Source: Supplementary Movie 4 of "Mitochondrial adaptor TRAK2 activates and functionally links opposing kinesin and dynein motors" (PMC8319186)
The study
TRAK proteins link mitochondria to kinesin-1 (a plus-end motor) and dynein-dynactin (a minus-end motor). The authors put extracts of COS-7 cells expressing tagged TRAK2 into flow chambers with microtubules and follow single particles by TIRF microscopy at 37 °C. No intact cells are filmed.

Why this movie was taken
It belongs to the test of LIS1, a dynein-binding protein. The cells expressed Halo-TRAK2 together with extra HA-tagged LIS1, which is not fluorescent here. Red: Halo-TRAK2 labelled with TMR. Cyan: dynamic microtubules grown from seeds fixed to the glass. The authors give the microtubule plus-end as on the right; more than one microtubule is in view and they do not say which is meant. Single panel. The methods give 4 frames per second for TRAK2 and one frame per 10 s for microtubules. The printed clock (min:s) runs from 00:00 to 00:25. Scale bar 5 µm.

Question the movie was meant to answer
With extra LIS1 present, do TRAK2 particles move along the microtubule, and if so in which direction and how?

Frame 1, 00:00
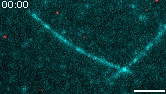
TRAK2 is an adaptor that can bind both kinesin-1, which walks to microtubule plus-ends, and dynein-dynactin, which walks to minus-ends; in cells it couples these motors to mitochondria. Here the organelle is gone, and the motors presumably come from the COS-7 extract, so a labelled TRAK2 particle can report which motor is driving it. Other work shows that LIS1 helps open autoinhibited dynein and assemble it with dynactin and an adaptor. Extra LIS1 might therefore favour minus-end runs, or, if the two motors depend on each other within the TRAK2 complex, also change plus-end runs. LIS1 and the motors are unlabelled, so their action must be inferred from direction, speed and pausing.

At the start, one microtubule about 19 µm long crosses a second near one of its ends, offering a track with a junction. If the authors' plus-end refers to this long filament, it lies just past the crossing, so kinesin would carry TRAK2 toward the junction and dynein away from it. Most TRAK2 particles lie off the lattice, probably stuck to glass or briefly near it. Only a very faint signal on the long microtubule, partway to the crossing, may be a bound particle. A single frame cannot show whether it is moving, and the crossing carries no clear TRAK2.

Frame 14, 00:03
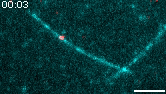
A TRAK2 complex has landed on the long microtubule and is travelling along it away from the crossing. The track was empty there until about 2 s. The complex first appears 0.4-0.5 µm to one side of the displayed filament and barely advances for a quarter second, then covers about 1 µm in every quarter second with no reversal, converging on the filament by 3 s. The early offset could mean that it was still being captured, or that the filament bows slightly in a way the slow microtubule sampling misses. If the plus-end lies at the crossing, as the authors' orientation suggests for this filament, this is a minus-end run, the direction of dynein-dynactin. One-directional movement over about 3.5 µm argues for motor stepping rather than diffusion along the lattice.

The speed after landing, roughly 4-4.5 µm/s by the clock, is high for dynein: purified dynein-dynactin with a TRAK2 fragment moves at about 0.9 µm/s (PMC10011603). The sideways shift is far too small to explain it. LIS1 may have helped assemble this active complex, as it roughly doubles landing of such complexes in that purified system, but one run without a control cannot show that.

The faint speck noted earlier on this microtubule stayed put while the runner appeared elsewhere, so it was not the moving complex. Off-track particles flicker or disappear, fitting brief encounters with the glass.

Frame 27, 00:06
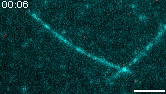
The TRAK2 complex finishes its run, stalls, makes one last short advance and then leaves the microtubule. It keeps moving away from the crossing for about another 3.7 µm in a second, slowing from about 4 to just over 3 µm/s. It then holds still to within about 0.1 µm for about 1.5 s, hops a further 0.4 µm the same way, and is gone a quarter second later, at 6 s. It was then still about 2-3 µm short of the visible far end, so it did not simply run off the tip.

The complex was on the lattice throughout this fast phase, so the speed belongs to its travel along the track. The unidirectional run still fits dynein-dynactin if the plus-end lies at the crossing. The final hop in the original direction shows that the stalled complex could still move forward, so a lattice obstacle or a temporary change of motor state fits the pause. Opposing kinesin remains possible, but no reversal shows it, and in a purified system kinesin is excluded from TRAK being carried to the minus-end (PMC10011603). The complex was undimmed in its last frame, so abrupt loss of such a bright particle probably means detachment, though bleaching remains possible.

A faint TRAK2 particle sits beside the crossing for about 2 s but shows no directed movement.

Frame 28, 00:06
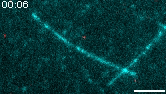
The long microtubule now shows a clearer, longer tip beyond the crossing, by roughly 0.8 µm, probably because tubulin is adding there. Bright patches along its lattice stay in place, so the filament has not slid. Growth at this end would fit the authors' plus-end and modestly support reading the earlier TRAK2 run as minus-end directed. However, the free end of the crossing microtubule also sharpens, so loose ends settling into the thin illuminated layer could explain some of the gain. The opposite tip, already faint, looks slightly shorter, too weakly to call shrinkage. The sudden step probably reflects the slow sampling of the microtubule channel rather than a burst of assembly.

No TRAK2 complex starts a new run. The particle beside the crossing has gone without travelling along either track, fitting a brief encounter. The faint lattice speck and several off-track particles hold position, as expected for immobile binding without productive motor stepping.

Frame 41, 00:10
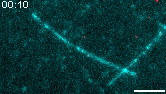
TRAK2 produces no new run for about four seconds, so productive engagement with a microtubule looks infrequent here even with extra LIS1. Complexes still reach the surface: a bright one appears about 2 µm from the crossing microtubule's free end at 7 s and is soon gone, and another stays roughly 1 µm from the long microtubule at about 8-9 s. That gap far exceeds the reach of a motor-adaptor complex, so the second was probably stuck briefly to glass and then released or bleached. A weaker signal does lie on the crossing microtubule, near where it leaves the field, for about a second from just before 8 s. It does not move steadily along the lattice, so, if it is TRAK2, this is a contact without productive stepping.

The faint lattice speck flickers but keeps its place. If it is TRAK2, it is tethered without net stepping, perhaps through an inactive motor or direct lattice contact; a defective motor or incomplete assembly would look the same.

Both microtubules look unchanged, but their slow sampling makes this weak evidence against growth. The quiet interval adds nothing to the direction question, which still rests on one run.

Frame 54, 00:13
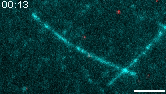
TRAK2 complexes keep reaching the surface, but none starts a directed run. A faint signal appears on the long microtubule at about 12 s, between mid-filament and the end far from the crossing, and is gone within about half a second without clear displacement. If it is TRAK2, this is a brief, unproductive lattice encounter: the complex may lack an active motor or may have let go before stepping. Just before it, at about 11 s, a particle sat roughly 1.5 µm to one side of the filament, but diffusion from there to the lattice cannot be established.

A brighter complex lands about 7 µm from either track at 12 s and stays put, so it is probably stuck to glass. The fixed speck on the long microtubule flickers in place, again without net stepping.

The microtubules and their background look identical throughout, which suggests the same slowly sampled image is still displayed, so tip growth cannot be judged here. Direction still rests on the one earlier run.

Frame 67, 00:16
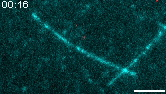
TRAK2 still makes no new run, so roughly ten seconds have now passed since the one moving complex left its track. Complexes continue to reach the surface without engaging: the bright one far from both microtubules holds its position and then disappears abruptly by 14 s, a stay of about 2 s that fits release from glass or bleaching. Another appears near 15 s about 2 µm from the long microtubule and is gone within about half a second, too far away for its motors to have touched the lattice.

The fixed speck on the long microtubule fades in and out and is barely detectable by 16 s. Its return to the same spot after dimming suggests one weak, blinking complex held in place rather than a motor stepping, though repeated binding at a favoured site is possible.

The microtubule image has not visibly changed, so neither tip growth nor polarity gets new evidence.

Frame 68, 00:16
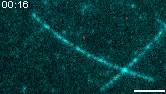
The microtubules have grown, which gives the best evidence so far for track polarity. Past the crossing, the long microtubule gains about 3 µm, while its opposite tip and the bright lattice patches keep their places, so tubulin addition at one end explains this better than sliding. Plus-ends add tubulin faster, so this agrees with the authors' orientation and strengthens the reading of the earlier TRAK2 run as minus-end directed, as expected for dynein-dynactin.

The crossing microtubule's free end also extends by about 1.5 µm, so that tip is probably a plus-end too. The abrupt change reflects microtubule sampling about every 10 s. By the clock the long tip grew near 18 µm/min, about four times its gain in the previous sampling interval and about four times the 4-5 µm/min at the plus-end in the study's companion movie without extra LIS1. Growth may really have speeded up, but part of the new tip may instead have settled into the illuminated layer, or more time may separate the microtubule images than the clock suggests. The direction of growth is therefore firmer than its rate.

TRAK2 does not use the new lattice: the visible particles lie off-track, and none starts a run.

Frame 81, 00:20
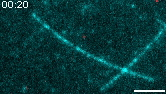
TRAK2 reaches the track again but does not start a run. From about 19 s, a faint complex lies on the long microtubule, just under 1 µm from the crossing on the side away from its newly grown tip. It stays within about 0.2 µm for about a second and has faded almost to background at 20 s. If it is bound, the complex probably lacks an engaged motor, or dynein and kinesin hold each other in check; a brief glass contact beside the lattice would look the same.

The fixed speck on the long microtubule brightens in place around 17-18 s, so it remains bound without stepping. Another TRAK2 complex keeps its position about 2 µm off the lattice for the whole interval, as it has since the start, as expected for adsorption to glass, while several others come and go. Extra LIS1 evidently does not make every encounter productive. The displayed microtubules are unchanged, adding nothing on growth or polarity.

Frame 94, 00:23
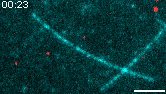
TRAK2 meets both microtubules in this interval but engages neither productively. At almost 21 s a bright complex lights up on the long microtubule at the site near the crossing where a fainter one sat at 19 s, and a second appears on the same filament about 2.5 µm farther from the crossing. Both are gone a quarter second later, so neither steps visibly; the return to one site fits a blinking complex or repeated binding there. Another particle next appears about 1.3 µm to the side of the filament, too far away to be riding it.

Between about 21 and 23 s a weak signal shows intermittently along the crossing microtubule's arm. It lies about 0.6 µm off the displayed lattice, then on or close to it at 22 s for two frames, then 1 µm or more to the side. These excursions, broken by frames with no signal, do not fit motor stepping along a fixed track; diffusion just above the glass, or several separate brief contacts, fits better. Because the microtubule image is sampled slowly, some offset could be filament movement it misses.

A much brighter TRAK2 particle lands about 1.5 µm from the nearest filament and stays put, perhaps several TRAK2 molecules together. The complex about 2 µm off the long microtubule remains immobile, as does the faint lattice speck. The displayed tips are unchanged, and direction still rests on one run.

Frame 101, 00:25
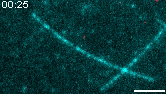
TRAK2 ends the movie without another directed run, while its brief surface contacts continue. The much brighter particle near the crossing microtubule disappears within about a quarter second of 23 s, and two others far from any track are gone within half a second. Another appears off-track for only an instant at about 24 s. The weak signal beside the crossing microtubule's arm also vanishes without following the lattice, which favours a passing contact over motor stepping.

One complex, about 2 µm off the long microtubule, still flickers in place, as it has since the first frame. TMR can therefore stay visible for 25 s, so many shorter stays probably reflect release rather than bleaching, though single dyes vary and this complex may carry more than one. The fixed lattice speck has dimmed but remains weakly above the lattice background, so it too has held one site for the whole movie without stepping.

With extra LIS1, TRAK2 thus made one clear run, of between 7 and 8 µm, probably toward the minus-end. That fits active dynein-dynactin, but without a control it cannot show LIS1's contribution or how often kinesin drives runs. The displayed microtubules are unchanged.

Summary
TRAK2 can recruit kinesin-1 and dynein-dynactin, so a particle's direction on a microtubule of known polarity suggests which motor drives it. Here the motors presumably come from the extract, and extra LIS1 could help activate dynein.

At 0 s, almost all TRAK2 particles lay off the tracks. From about 2 s, one complex moved along the long microtubule, away from the crossing. It covered about 7 µm in 2 s without reversing, stood still for about 1.5 s, advanced another 0.4 µm and was gone by 6 s, some 2-3 µm short of the far end. No other directed run followed. Other complexes met the glass, or briefly a track, without stepping, and a faint speck on the lattice stayed fixed throughout.

The long microtubule lengthened past the crossing by about 0.8 µm at 6 s and 3 µm at 16 s, when its opposite end held still. That makes the growing tip the probable plus-end, and the TRAK2 run probably minus-end directed.

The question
The movie answers this partly. With extra LIS1, TRAK2 can move processively: one complex ran in one direction at roughly 3-4.5 µm/s by the clock, paused, hopped on and probably detached, between about 2 and 6 s. The run falls between the frames shown again here; at 6 s the complex has already gone. Polarity is visible at 6, 13 and 20 s, as the tip beyond the crossing lengthens, in agreement with the authors' orientation if they mean this filament. The run was therefore probably toward the minus-end, as dynein-dynactin would drive it. In the companion movie without extra LIS1, a TRAK2 particle instead runs toward the growing plus-end, but these are single chosen examples. One run cannot give the usual direction or run frequency. Without matched counts or labelled motors, it cannot show what LIS1 contributed.

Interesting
First, the TRAK2 run was fast, then stalled and restarted before the track ended. Purified dynein-dynactin with a TRAK2 fragment moves at about 0.9 µm/s (PMC10011603), and the companion plus-end run averages about 1.6 µm/s by its clock. LIS1 can speed dynein by 60-175% in another purified system (PMC5413349), which alone would not reach this value; several active dyneins might add speed, or the clock may understate the real time. The stall could be an obstacle or a change of motor state; the companion plus-end run also pauses and resumes, so pausing is not peculiar to LIS1 or to this direction. I am confident of the sequence, less so of the true speed, and unsure of the cause. Verified frame times, many kymographs, labelled dynein and kinesin, and motor inhibition would test this.

Second, the long microtubule's tip gained about twice as much as the crossing filament's free end at 16 s (3 against 1.5 µm), and about four times its own gain in the interval before. By the clock this is also about four times the plus-end growth in the companion movie. Growth may be uneven, a tip may have settled into the illuminated layer, or the real interval may have been longer, which would lower the run's speed too. Confidence in the direction of growth is moderate, in its rate low; faster tubulin imaging with an EB tip marker would help.

Third, a faint speck stayed fixed on the long microtubule for all 25 s, flickering at one spot. It may be TRAK2 held by an inactive motor or a favoured lattice site. Its persistence is clear but its identity is not, because it is weak. Motor-binding TRAK2 mutants and photobleaching-step counts could distinguish these.

